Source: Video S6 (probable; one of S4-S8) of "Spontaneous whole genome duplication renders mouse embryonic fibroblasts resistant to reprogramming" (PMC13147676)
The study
The authors culture primary mouse embryonic fibroblasts (MEFs), in which some cells have two nuclei, and test how genome doubling relates to reprogramming into induced pluripotent stem cells by retroviral Sox2, Klf4 and Oct4 in iCD1 medium.

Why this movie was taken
It belongs to a set following single mononucleated or binucleated MEFs through reprogramming; which case this file shows is not stated. Imaging began at viral infection (two 24 h rounds), before the change to iCD1. Phase contrast is grey; H2B-mCherry (red-orange) marks nuclei. The MEFs carry Oct4-GFP, a green reporter used to score reprogrammed colonies. Single panel, probably Incucyte, 10x objective. The printed clock runs from 0d 16h to 3d 3h, about 1 h per frame; its zero is probably the start of imaging. Scale bar 300 µm.

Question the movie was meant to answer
What happens over time to a tracked MEF and its nuclei during reprogramming: does it divide, does its number of nuclei change, does it survive, and does Oct4-GFP appear?

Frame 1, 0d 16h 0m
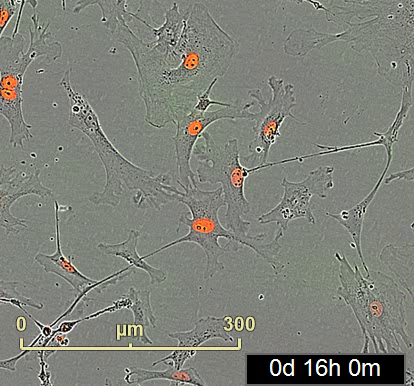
These mouse embryonic fibroblasts are still in their starting, mesenchymal state, flat and sparsely plated, crawling on broad lamellae and trailing long, thin processes. The clock puts them inside the two-day infection window, when retroviruses deliver Sox2, Klf4 and Oct4. These vectors generally need cells to pass through mitosis before they can integrate, so division matters both for transduction and for later reprogramming. In other work, reprogrammed fibroblasts shrink, divide faster, become epithelial and only late switch on endogenous Oct4, which the Oct4-GFP reporter would reveal here.

The experiment asks whether a cell with one or two nuclei divides, merges its genomes at mitosis, or dies. H2B-mCherry marks chromatin in only some of the cells, so nuclei can be counted reliably only in those. Most labelled cells have one oval interphase nucleus, with dark nucleoli where chromatin is sparse. The cell near the left edge holds two closely apposed nuclei and is probably binucleated, though overlapping neighbours are possible. The large nucleus of the central star-shaped cell might mean extra DNA, but size alone cannot show ploidy. No labelled cell shows condensed mitotic chromosomes. The faint haze over the widest cell is probably background or autofluorescence, so I see no convincing Oct4-GFP.

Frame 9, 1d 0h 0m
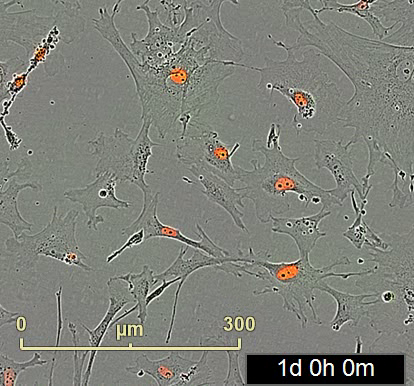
Most fibroblasts spent these eight hours migrating. They extend lamellae and then reel in long, taut tails, the usual mesenchymal cycle of protrusion and rear retraction. The star-shaped cell with the large nucleus moved roughly 130 µm and kept one interphase nucleus with clear nucleoli.

The main change is in the probable binucleated cell at the left edge, which may have divided. Its two nuclei stay pressed together through 23 h. Within the next hour they give way to two contracted, refractile bodies about 50 µm apart, joined by a thin, beaded strand, each holding a small, irregular clump of H2B-mCherry. Two small chromatin masses in separate bodies with a bridge between them would fit the end of cytokinesis. If one binucleated cell has divided, each product could receive a mononucleate, doubled genome. No rounded metaphase or anaphase was caught, and hourly sampling can miss a quick mitosis. Sharp contraction from stress or early death, or two overlapping cells pulling apart, therefore remain possible.

Elsewhere I see no condensed chromosomes in labelled cells, and there is still no convincing Oct4-GFP, as expected this early.

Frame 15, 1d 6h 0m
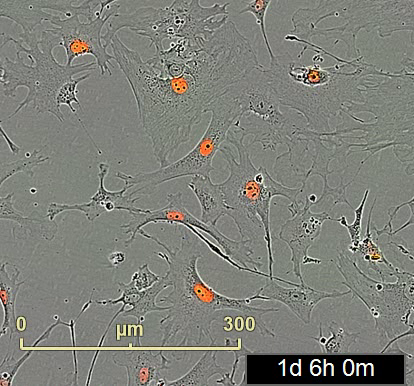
The probable binucleate now reads as two separate cells, and division is the better fit. By 1 h the strand is gone and one labelled cell has re-spread into broad lamellae. It holds a single nucleus of roughly half the pair's combined area, with nucleoli, and keeps one nucleus through 6 h. Recovery this quick argues against early death. Its partner probably left across the nearby field edge, where a sliver of H2B-mCherry shows from about 2 h. Without a metaphase or anaphase frame, two overlapping fibroblasts pulling apart, or a binucleated cell torn in two by traction, cannot be excluded.

Elsewhere migration dominates: the large-nucleus star-shaped cell crawls about 120 µm, thinning and dragging out its rear, with one nucleus and visible nucleoli. I see no condensed chromosomes at the sampled times. The widest cell shows an unlabelled nuclear outline beside the labelled nucleus. A shared cytoplasm should supply H2B-mCherry to both, so these are probably overlapping cells.

The compact cell lying over a flat neighbour stays contracted around a smaller-looking nucleus, possibly stressed. A rough, refractile cell newly arrived at the opposite edge glows diffusely, more likely autofluorescence than Oct4-GFP this early.

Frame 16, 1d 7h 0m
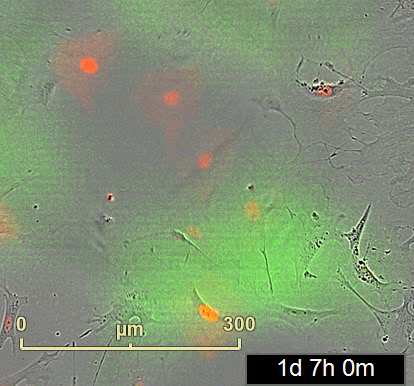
The fibroblasts have probably not switched on Oct4-GFP. The green signal that appears within this hour spreads smoothly across cells and bare dish alike and follows no cell or nucleus. Endogenous Oct4 activation would show as discrete cells or colonies, usually days later, so this is more likely fluorescence in the medium or an optical disturbance.

Nor have the cells detached. Their outlines fade where phase contrast fails, but most labelled nuclei remain identifiable as single interphase nuclei. Most of these, along with cells still sharp and spread at the opposite side, are displaced the same way, so much of the apparent movement is the dish shifting rather than crawling. Handling for the second viral round could explain both the shift and the haze, but that is a guess.

The large-nucleus star-shaped cell keeps one nucleus. Blur hides its nucleoli and could conceal early chromatin condensation, but no labelled nucleus has visibly split. A blurred H2B-mCherry glow at the left edge could be the departed partner returning, though its identity is unclear.

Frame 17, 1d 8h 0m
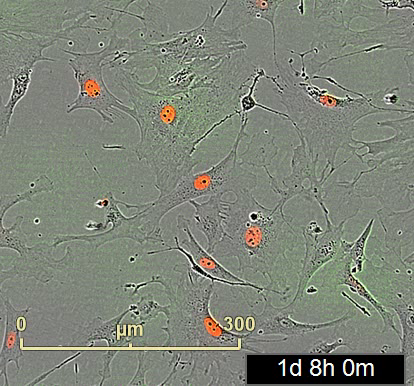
The fibroblasts have come through the disturbance attached, spread and still in interphase. The strong patches in the Oct4-GFP channel are gone within the hour. A weaker haze remains over cells and bare dish alike, at about twice its level before the disturbance. The same field-wide rise comes at this clock hour in other movies of the study. It therefore probably reflects fluorescent fresh medium, perhaps at the second infection, rather than Oct4-GFP, which would stay inside cells. Diffuse glows over the widest cell and over the rough, refractile cells at the opposite side, which also carry reddish specks, are still best read as autofluorescence.

Sharp nucleoli are back in most labelled nuclei. The star-shaped cell keeps its single large nucleus. A mononucleate neighbour to its upper right now has a nucleus about a fifth larger than at 6 h, with several small nucleoli, from DNA replication, growth or flattening. Nucleoli disassemble as mitosis begins, so the blurred nuclei at 7 h were probably not dividing, and no new nuclear pair has appeared. Most nuclei shift the same way again, limiting what can be called migration.

The blurred H2B-mCherry glow at the left edge leaves no nucleus there, so the departed partner's return is unsupported. A few unlabelled cells are contracted onto thin, branching processes, retracting or possibly stressed.

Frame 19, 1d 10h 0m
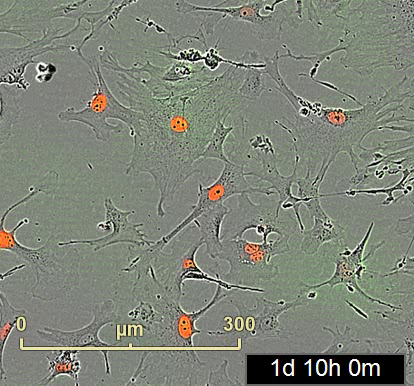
The labelled fibroblast to the upper right of the star-shaped cell, whose single nucleus had enlarged by 8 h, has probably gone through mitosis and become binucleated. At 9 h it has pulled in and rounded up, its surface blebbing, its H2B-mCherry compacted into a dense, irregular mass to one side. By 10 h it has re-spread around two smaller, touching nuclei that already show nucleoli, so its chromatin has decondensed. Recovery argues against death, although blebbing alone could have suggested it.

No boundary is visible between the nuclei, which suggests that chromosomes separated but cytokinesis failed or its furrow regressed. No anaphase or furrow was caught, however, so two overlapping daughters, or mitotic slippage leaving a lobed nucleus, remain possible. If a virus had entered, nuclear envelope breakdown would have given it access to the chromosomes.

The large-nucleus star-shaped cell did not divide; it stays spread below this one with one smooth, nucleolated nucleus. Elsewhere, an unlabelled cell forms paired, blebbing bodies, and a labelled cell at the lower border is contracted around irregular chromatin; both could be dividing or dying. A labelled nucleus has entered at the left edge, its identity unknown. There is still no convincing Oct4-GFP.

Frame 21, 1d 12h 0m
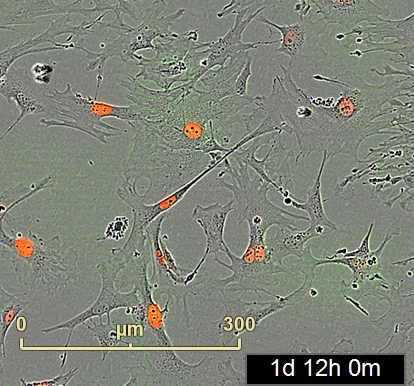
The cell that recently passed through mitosis is behaving as one binucleated fibroblast. It draws in by 11 h, then fans out a broad lamella by 12 h, and through both changes its two nuclei stay pressed together with clear nucleoli. Separate daughters would be expected to crawl apart, so failed cytokinesis gains support, although a deeply lobed nucleus is still possible.

The contracted cell at the lower border was probably dividing rather than dying, because by 11 h it has re-spread with two adjacent, paler nuclei. The field edge then crops it, so whether it split is unknown. The unlabelled blebbing pair is replaced by spread cells, consistent with two daughters settling. Another unlabelled cell rounds up and blebs by 12 h, entering either mitosis or death.

The elongated fibroblast reverses polarity: its former tail side becomes a broad front, its old front a long tail, and its single nucleus travels about 65 µm. I see no convincing Oct4-GFP.

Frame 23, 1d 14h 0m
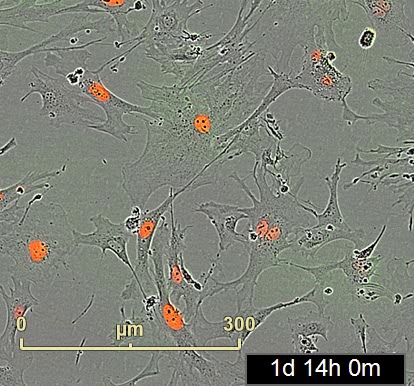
The broad labelled fibroblast in the upper right has divided its nucleus. At 13 h it rounds up on radiating retraction fibres, its H2B-mCherry compacted and its nucleoli no longer clear. By 14 h two small, compact nuclei, matched in H2B-mCherry brightness, lie about 40 µm apart at its site, apparently in one re-spread, granular cytoplasm. Re-spreading argues against death. A neighbour's nucleus lay beside the rounded cell at 13 h, but it was much dimmer than either of these, so the pair are probably sister nuclei rather than one cell beside its neighbour. Whether cytokinesis will finish is not yet clear, because no boundary separates them.

The post-mitotic binucleate candidate spreads more widely, and its two nuclei rotate and separate slightly within what looks like one cytoplasm. That makes a single lobed nucleus less likely and strengthens the case for failed cytokinesis.

The unlabelled blebbing body beside the elongated fibroblast has shrunk into vesicular clusters without re-spreading, so death now fits better than mitosis. The elongated fibroblast keeps advancing with one nucleus. Convincing Oct4-GFP is still absent; the brief glow in the rounded cell is probably autofluorescence or thickness.

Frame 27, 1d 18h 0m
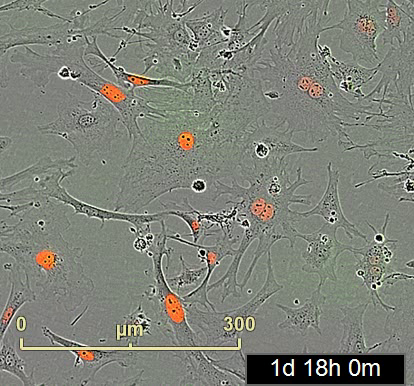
A labelled fibroblast has completed an ordinary division, the clearest in this movie. The slim cell above the large elongated nucleus rounds up by 16 h on thin retraction fibres, its H2B-mCherry condensed. An hour later two small labelled nuclei lie well apart, and by 18 h each sits in its own narrow cell, so cytokinesis probably succeeded.

The upper-right pair took a different course. Its sister nuclei, separate at 14 h, come together by 15 h and stay touching, nucleoli visible, inside one broadly spread cytoplasm, while the dim neighbour appears as a separate third nucleus that moves away. Daughters drawn back together by furrow regression fit best, giving a second binucleate. A third, weakly labelled cell in the upper-right corner also carries two touching, nucleolated nuclei of unseen origin. The first binucleate candidate keeps its two nuclei about eight hours after its mitosis, with no sign of nuclear merging.

The elongated fibroblast keeps one nucleus and crawls roughly 190 µm, freeing its long tail by 17 h; an unlabelled spindle left there may be torn cytoplasm or another cell. I still see no convincing Oct4-GFP.

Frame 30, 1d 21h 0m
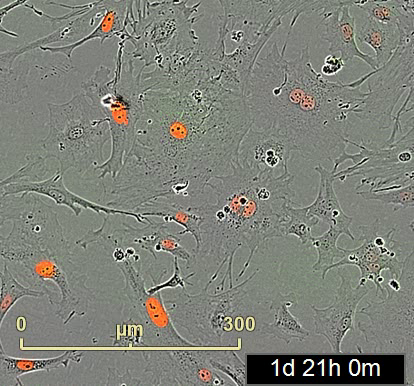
A binucleated fibroblast has probably divided into two mononucleate cells. The weakly labelled corner cell in the upper right, which carried two touching nuclei for hours up to 18 h, is one round, dense ball at 19 h. By 20 h two nuclei lie apart at its site, with the same single labelled neighbour beside them, and each then sits in its own spreading cell. Two nuclei going into one rounded cell and one nucleus coming out in each daughter fit a shared mitosis with successful cytokinesis, so the two genomes could have been pooled and redistributed. A deeply lobed starting nucleus is the main alternative. The slender cell at the lower border also rounds up at 19 h, then re-spreads by 20 h with one visible nucleus; a sister may lie beyond the field edge.

The other two binucleate candidates hold their paired nuclei, with nucleoli throughout. The first, now about 11 h past its mitosis, draws in its long processes and flattens widely, while refractile bodies gather over it, either clinging debris or vesicles. The two daughters of the 16 h division stay apart, their nuclei larger and flatter, supporting completed cytokinesis.

Refractile material now overlies the elongated upper-left cell's nucleus, so its irregular outline does not establish death. There is still no convincing Oct4-GFP.

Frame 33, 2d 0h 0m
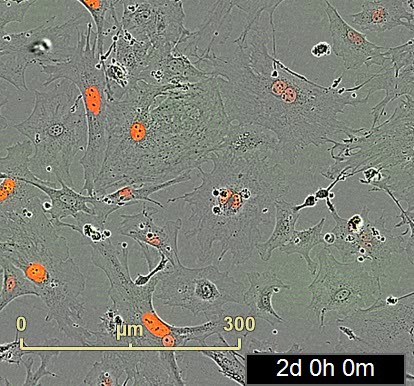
Neither post-mitotic binucleate candidate divides or visibly merges its nuclei over these three hours. About 14 h past its mitosis, the central one withdraws its long tails and spreads into a scalloped disc, its two nuclei still touching and nucleolated. The refractile bodies stay gathered around those nuclei, so they are probably vesicles, engulfed material or firmly stuck debris. The upper-right candidate also keeps both nuclei inside one broad cytoplasm.

At the left edge a labelled cell has probably just been through mitosis. It appears at 23 h as a rough, blebbing, rounded body with irregular H2B-mCherry, much as the central cell looked when it rounded. By 0 h it has re-spread around chromatin that looks lobed or paired and shows nucleoli. The edge crops it, so overlying debris is still possible.

The elongated upper-left fibroblast is alive: by 22 h the debris has drifted onto its neighbour, exposing one interphase nucleus. A small, paler nucleus now abuts the large elongated one, but it approached from elsewhere and carries far less H2B-mCherry, so two overlapping cells fit better than a new binucleate. An unlabelled cell collapses onto dark, beaded processes within the last hour, from retraction or early death.

At 0 h most nuclei shift together by some 20–30 µm and the diffuse background in the Oct4-GFP channel rises slightly, as it does at this hour in other movies of the study. That suggests medium handling, perhaps the iCD1 change. I see no convincing Oct4-GFP.

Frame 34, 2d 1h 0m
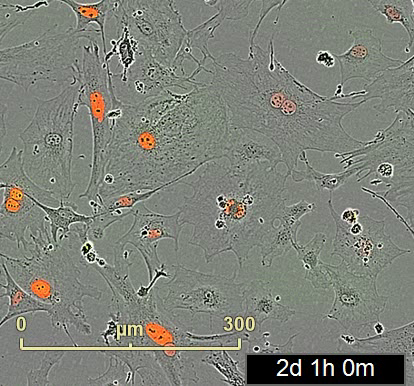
A third binucleate candidate comes into clear view at the left edge, where two H2B-mCherry nuclei of similar size and brightness touch, each with nucleoli. They probably did not form this hour: the cropped edge already showed a lobed or paired signal, and most cells shift the same way, bringing more of this one into the field. They more likely come from the rounding seen at this edge at 23 h, so this would be a third cell leaving mitosis with two nuclei. Matching H2B-mCherry fits nuclei sharing one cytoplasm, but an overlapping sister is possible and no furrow was seen.

Both earlier candidates keep their paired interphase nuclei. The central cell's refractile bodies travel with its nuclei, favouring vesicles or firmly attached material over loose debris.

Where the unlabelled cell had collapsed onto beaded processes, a small spread cell now occupies the site, so transient retraction looks likelier than death, if it is the same cell. The diffuse background does not rise again this hour, so the new shift looks like a small repositioning of the view after the handling at 0 h. I see no convincing Oct4-GFP.

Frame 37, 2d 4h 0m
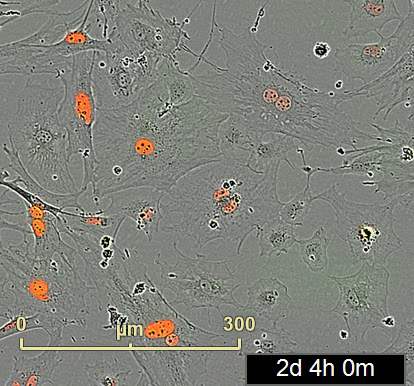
These fibroblasts keep remodelling their shape and position while their nuclei stay in interphase. At the left edge, the third binucleate candidate narrows and moves about 40 µm into the field. Its two nuclei swing into line and become more oval but never part, each keeping its nucleoli. Travelling and deforming as a unit favours one shared cytoplasm, although an unlabelled cell crossing over it obscures the boundary.

About 19 h and 15 h past their mitoses, the central and upper-right candidates also keep two nuclei, with no sign of merging or re-entering mitosis. The former star-shaped cell still has its single large nucleus, now covering nearly twice its starting area without a mitosis having been seen; flattening, DNA replication or endoreplication could each do this. The lower-left nucleus gains a crescent-shaped lobe, probably a fold or bulge of the nuclear envelope, because its nucleoli persist.

Between 3 h and 4 h, refractile material gathers over the nucleus of a spread cell at the right, perhaps engulfed debris carried inward or simply loose debris shifting. Its mixed glow suggests autofluorescence, so I see no convincing Oct4-GFP.

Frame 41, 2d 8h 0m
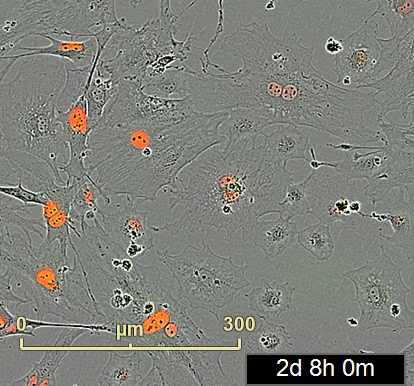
A faintly labelled fibroblast at the right has probably divided, despite the refractile material over its nucleus. Still spread at 6 h, it has contracted into a bright, elongated body by 7 h, and by 8 h two weak H2B-mCherry nuclei lie roughly 85 µm apart in separate bodies, joined by a thin, beaded strand. Two labelled units favour mitosis with a lingering bridge over collapse, but no condensed plate was caught, so abrupt retraction or early death remains possible. Most of the refractile material stays with one of them, and the glow over it in the Oct4-GFP channel is largely gone, consistent with autofluorescence rather than Oct4-GFP.

All three binucleate candidates keep paired, nucleolated nuclei. The left one creeps forward and its nuclei pivot together without parting, as nuclei in one cytoplasm would. The central and upper-right cells are now about 23 h and 19 h past mitosis, with no merging or renewed division.

A labelled cell at the lower-left border extends a thin process roughly 90 µm, while its nucleus moves back toward the field edge. Convincing Oct4-GFP is still absent.

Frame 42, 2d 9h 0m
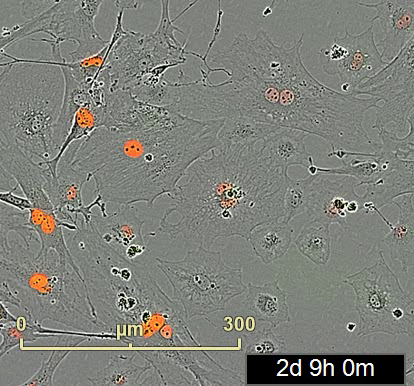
The right-hand pair now looks more like daughters finishing division than a collapsing cell. Each weakly labelled nucleus sits in its own flattened cytoplasm, and the strand still runs from the outer cell but seems to stop short of its partner. That fits a late bridge thinning and parting, though a fine connection could be missed and no anaphase was caught.

The left binucleate candidate backs roughly 15 µm toward the field edge. Its two nuclei shift as a unit, still touching and with clear nucleoli, again favouring one cytoplasm. The central and upper-right candidates, about 24 h and 20 h past mitosis, keep separate interphase nuclei.

Next to the widest cell, the labelled elongated fibroblast narrows into a taut tail. A branched, dark process remains near its former lower reach, either its torn rear or a neighbour's retracting arm. The upper-left labelled fibroblast moves about 30 µm. There is still no convincing Oct4-GFP.

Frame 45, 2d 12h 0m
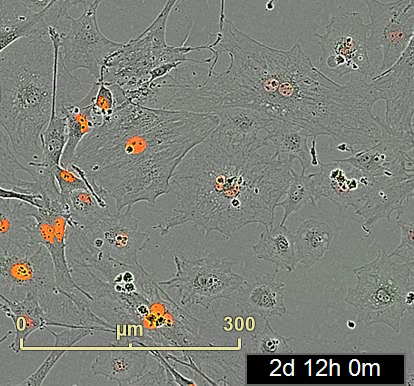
A labelled fibroblast in the upper-left group has completed a division. Spread and spindle-shaped at 9 h, it is round at 10 h, with compacted, irregular H2B-mCherry. By 11 h three labelled nuclei occupy the site of two, and by 12 h all three lie apart in narrow cell bodies with decondensed chromatin. Cytokinesis therefore probably succeeded, though crowding obscures which two are sisters. The others crawl apart quickly, unlike the binucleate candidates.

The central and upper-right candidates, about 27 h and 23 h past mitosis, keep paired, nucleolated nuclei. The left candidate's nuclei overlap, then lie side by side with a cleft; an internal boundary cannot be excluded, so overlapping cells remain possible.

The lower-left nucleus now looks smoothly oval, fitting a reversible fold or rotation better than a separate fragment, although refractile bodies have moved over it. The right-hand daughters lose their strand and separate further, supporting abscission. I see no convincing Oct4-GFP.

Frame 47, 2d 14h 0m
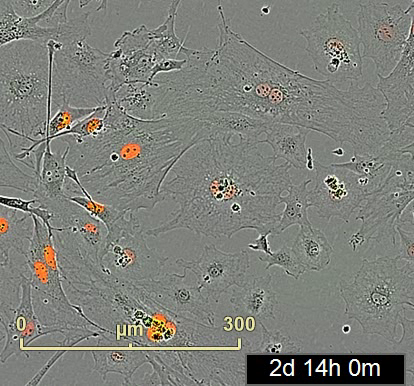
The recently divided upper-left fibroblasts are re-establishing polarity, which further supports successful cytokinesis. At 13 h one of the upper two is still compact and dark, but by 14 h both are stretched, one with a long process of roughly 100 µm. The lower labelled cell moves about 50 µm away from them. All three nuclei stay in interphase.

The left candidate's nuclei no longer lie side by side: they slide into a staggered line with a narrow gap. Nuclei can slide within one cytoplasm, but this slightly weakens my view that they move as a unit, and two overlapping cells remain possible. The upper-right candidate keeps two clear, nucleolated nuclei about 25 h past mitosis, while refractile bodies over the central pair make counting less certain.

Below the central cell, what looked like one unlabelled fibroblast becomes two spread cells about 50 µm apart. I saw no rounding, so overlapping neighbours separating is likelier than division. I see no convincing Oct4-GFP.

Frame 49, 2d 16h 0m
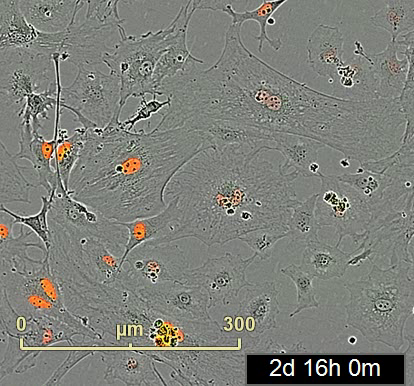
The daughters of the latest upper-left division are behaving as independent migrating fibroblasts, which further supports completed cytokinesis. The lower labelled cell swings a long process toward the central cell by 15 h, then fans out a broad front and keeps a thin tail by 16 h, carrying its single nucleus about 60 µm. The upper two converge by 15 h but re-spread on opposite sides of a taut process, each with one nucleolated nucleus, so this is contact rather than fusion.

The left candidate's nuclei pivot into a V without parting. The dark process crossing them withdraws and exposes no clear boundary, modestly favouring one cytoplasm. About 31 h and 27 h past mitosis, the central and upper-right candidates still show paired interphase nuclei.

Two unlabelled upper-left cells look freshly contracted and dark, while one below the central cell re-spreads, so contraction alone does not mean death. A mononucleate labelled fibroblast appears at the upper edge. I see no convincing Oct4-GFP.

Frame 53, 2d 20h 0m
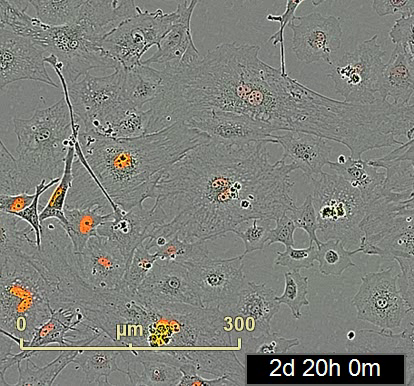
Small unlabelled fibroblasts to the right of the central cell are probably dividing. One is compact and dark at 17 h and its neighbour contracts at 18 h. By 20 h two neighbouring small cells occupy each site, although without H2B-mCherry I cannot exclude neighbours crawling in. In other work reprogramming follows cell-cycle acceleration (PMC5487535), but ordinary MEFs divide too.

The weakly labelled cell under refractile bodies below the central cell has probably divided as well. It is one of the two daughters born at about 1d 16–17h and had kept a single nucleus since. It elongates at 19 h, and by 20 h two pale nuclei lie about 40 µm apart, roughly 27 h after its birth. No condensed chromatin was seen, so this is not certain.

The central and upper-right candidates, about 35 h and 31 h past mitosis, keep paired interphase nuclei. The left pair closes its V into contact as it moves toward the field edge.

The three recently divided fibroblasts stay mononucleate. The lower one reverses and travels roughly 70 µm back. The two dark upper-left cells re-spread, so their contraction was transient. Mixed-channel tints follow thick or granular material, so I see no convincing Oct4-GFP.

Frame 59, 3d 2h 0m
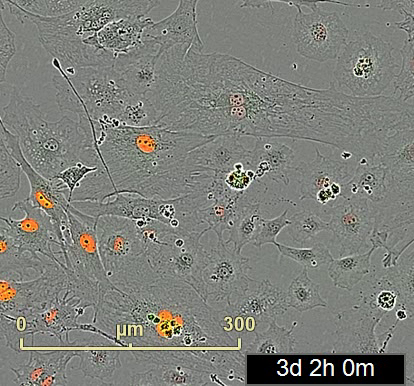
The central binucleate candidate has probably died without merging or dividing its nuclei. Still spread at 21 h, it collapses by 22 h, about 37 h after its mitosis, leaving fine retraction fibres. By 23 h it is a refractile ball with a beaded arm, and three hours later it has not re-spread, its paired nuclei no longer resolvable. Apoptosis fits; prolonged mitotic arrest is less likely. Viral stress, doubled genome or ingested debris might contribute, but the movie cannot say. An unlabelled cell at the lower right also balls up by 21 h and stays rounded, probably dying.

By contrast, the weakly labelled cell carrying refractile material rounds on retraction fibres at 21 h, and by 22 h two pale nuclei occupy its site, later about 60 µm apart, so it probably divided. It is the debris-bearing daughter of the 2d 7–8h division, so it has divided again after only about 14 h. That is roughly half the 27 h between the two divisions seen in the lineage below the central cell. Faster cycling would fit an early reprogramming response, but one cell could simply be a quick fibroblast.

The upper-right binucleate's nuclei pivot together, 37 h past mitosis. The left pair stays touching but becomes cropped. Mixed glow on the collapsed cell suggests autofluorescence, not Oct4-GFP.

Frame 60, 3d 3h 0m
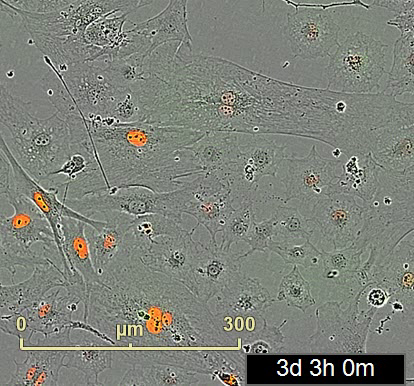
The central binucleate candidate has probably detached as a corpse. The refractile ball I take to be its remains, still present at 2 h, is gone with no spread labelled cell in its place, which fits death better than mitotic arrest. The unlabelled rounded cell at the lower right stays balled up and vesicular as nearby beaded material breaks up, also consistent with death. Loose debris has rearranged, most cells have shifted together, and the diffuse background in the Oct4-GFP channel has risen over cells and bare dish. Other movies of the study show the same rise at this hour, so a medium change probably washed the remains away.

Refractile bodies have largely cleared from the nucleus of the former star-shaped cell, so most were not engulfed. That nucleus was a single smooth oval when they began to gather at about 2d 9h; it now looks constricted into two lobes beside the smaller nucleus. A lobed or indented nucleus, or overlapping nuclei, are possible. I saw no rounding there, so division is unlikely.

The left pair has left the field, probably through the shift. About 38 h past mitosis, the upper-right candidate ends the movie with two interphase nuclei, neither merged nor divided again. I see no convincing Oct4-GFP.

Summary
The MEFs behave throughout as migratory mesenchymal cells: they push out lamellae, reel in tails and mostly round up to divide or die. A mononucleate labelled cell near the centre rounded and blebbed at 1d 9h and re-spread with two touching nuclei by 1d 10h, so cytokinesis probably failed. The star-shaped cell with a large nucleus is a different cell: it was never seen to divide, and its nucleus roughly doubled in area by 2d 4h and looked lobed at the end. An upper-right cell rounded at 1d 13h, separated two sister nuclei by 1d 14h and held them touching from 1d 15h. A left-edge cell probably did the same around 1d 23h. Other labelled cells gave separate daughters, most clearly at 1d 16–18h and probably at 2d 7–9h, 2d 10–12h, 2d 19–20h and 2d 21–22h. A binucleated corner cell probably divided into two mononucleate cells (1d 18–20h), and a left-edge binucleate may have done so at 0d 23h–1d 1h.

The central binucleate flattened widely, collapsed by 2d 22h and was gone at 3d 3h, probably dead. The upper-right one spread very broadly and kept two interphase nuclei to the end. The left-edge one left the field. Meanwhile small unlabelled cells became more numerous. Division supports retroviral integration, but factor delivery and expression were not visible.

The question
The movie answers this partly. The tracked cell is not marked, but the central one is the best guess, because it starts and stays near the centre and the movie ends as it disappears. If so, it went from one nucleus to two (1d 8h to 1d 10h), did not visibly divide or merge its nuclei afterwards, and probably died (2d 22h to 3d 3h). If the tracked cell is the upper-right one, it survived as a binucleate (1d 15h to 3d 3h). Hourly frames caught no anaphase or furrow, so overlapping daughters are not fully excluded. I saw no convincing Oct4-GFP. The diffuse rises at 1d 7h, 2d 0h and 3d 3h covered bare dish and came at the same hours in three other movies of the study, so they probably mark medium changes. In those movies discrete Oct4-GFP cells became clear only around day 5, so its absence here does not show that reprogramming failed.

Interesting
1. Two or three binucleates arose after mitosis in the first two days, so some genome doubling may follow culture or viral stress rather than precede it. I am moderately sure. Minute-scale imaging with membrane and midbody markers, with and without virus, would test it.

2. Binucleates differed in fate. The corner one probably divided into two mononucleate cells, which could turn two nuclei into one doubled genome per cell, whereas the central and upper-right ones did not divide in about 37–38 h. Extra centrosomes after failed cytokinesis can trigger p53- and p21-dependent arrest (PMC5287111), but primary human fibroblasts made binucleate with blebbistatin mostly entered S phase (PMC554097). Their H2B-mCherry also dimmed to about half while one weakly labelled mononucleate kept its brightness, so reporter silencing or turnover is possible. Confidence is low. FUCCI, EdU, p21 staining and DNA content would help.

3. By 3d 3h, small, compact cells crowd the right-hand side, and one weakly labelled lineage there divided twice within about 14 h, against about 27 h in another. This could be early reprogramming, with faster cycling and a beginning mesenchymal-to-epithelial transition, or simply quick or immigrating fibroblasts, or a response to iCD1. I am sure of the crowding, but not of its cause. E-cadherin and transgene staining, with an empty-vector control in iCD1, would distinguish these.

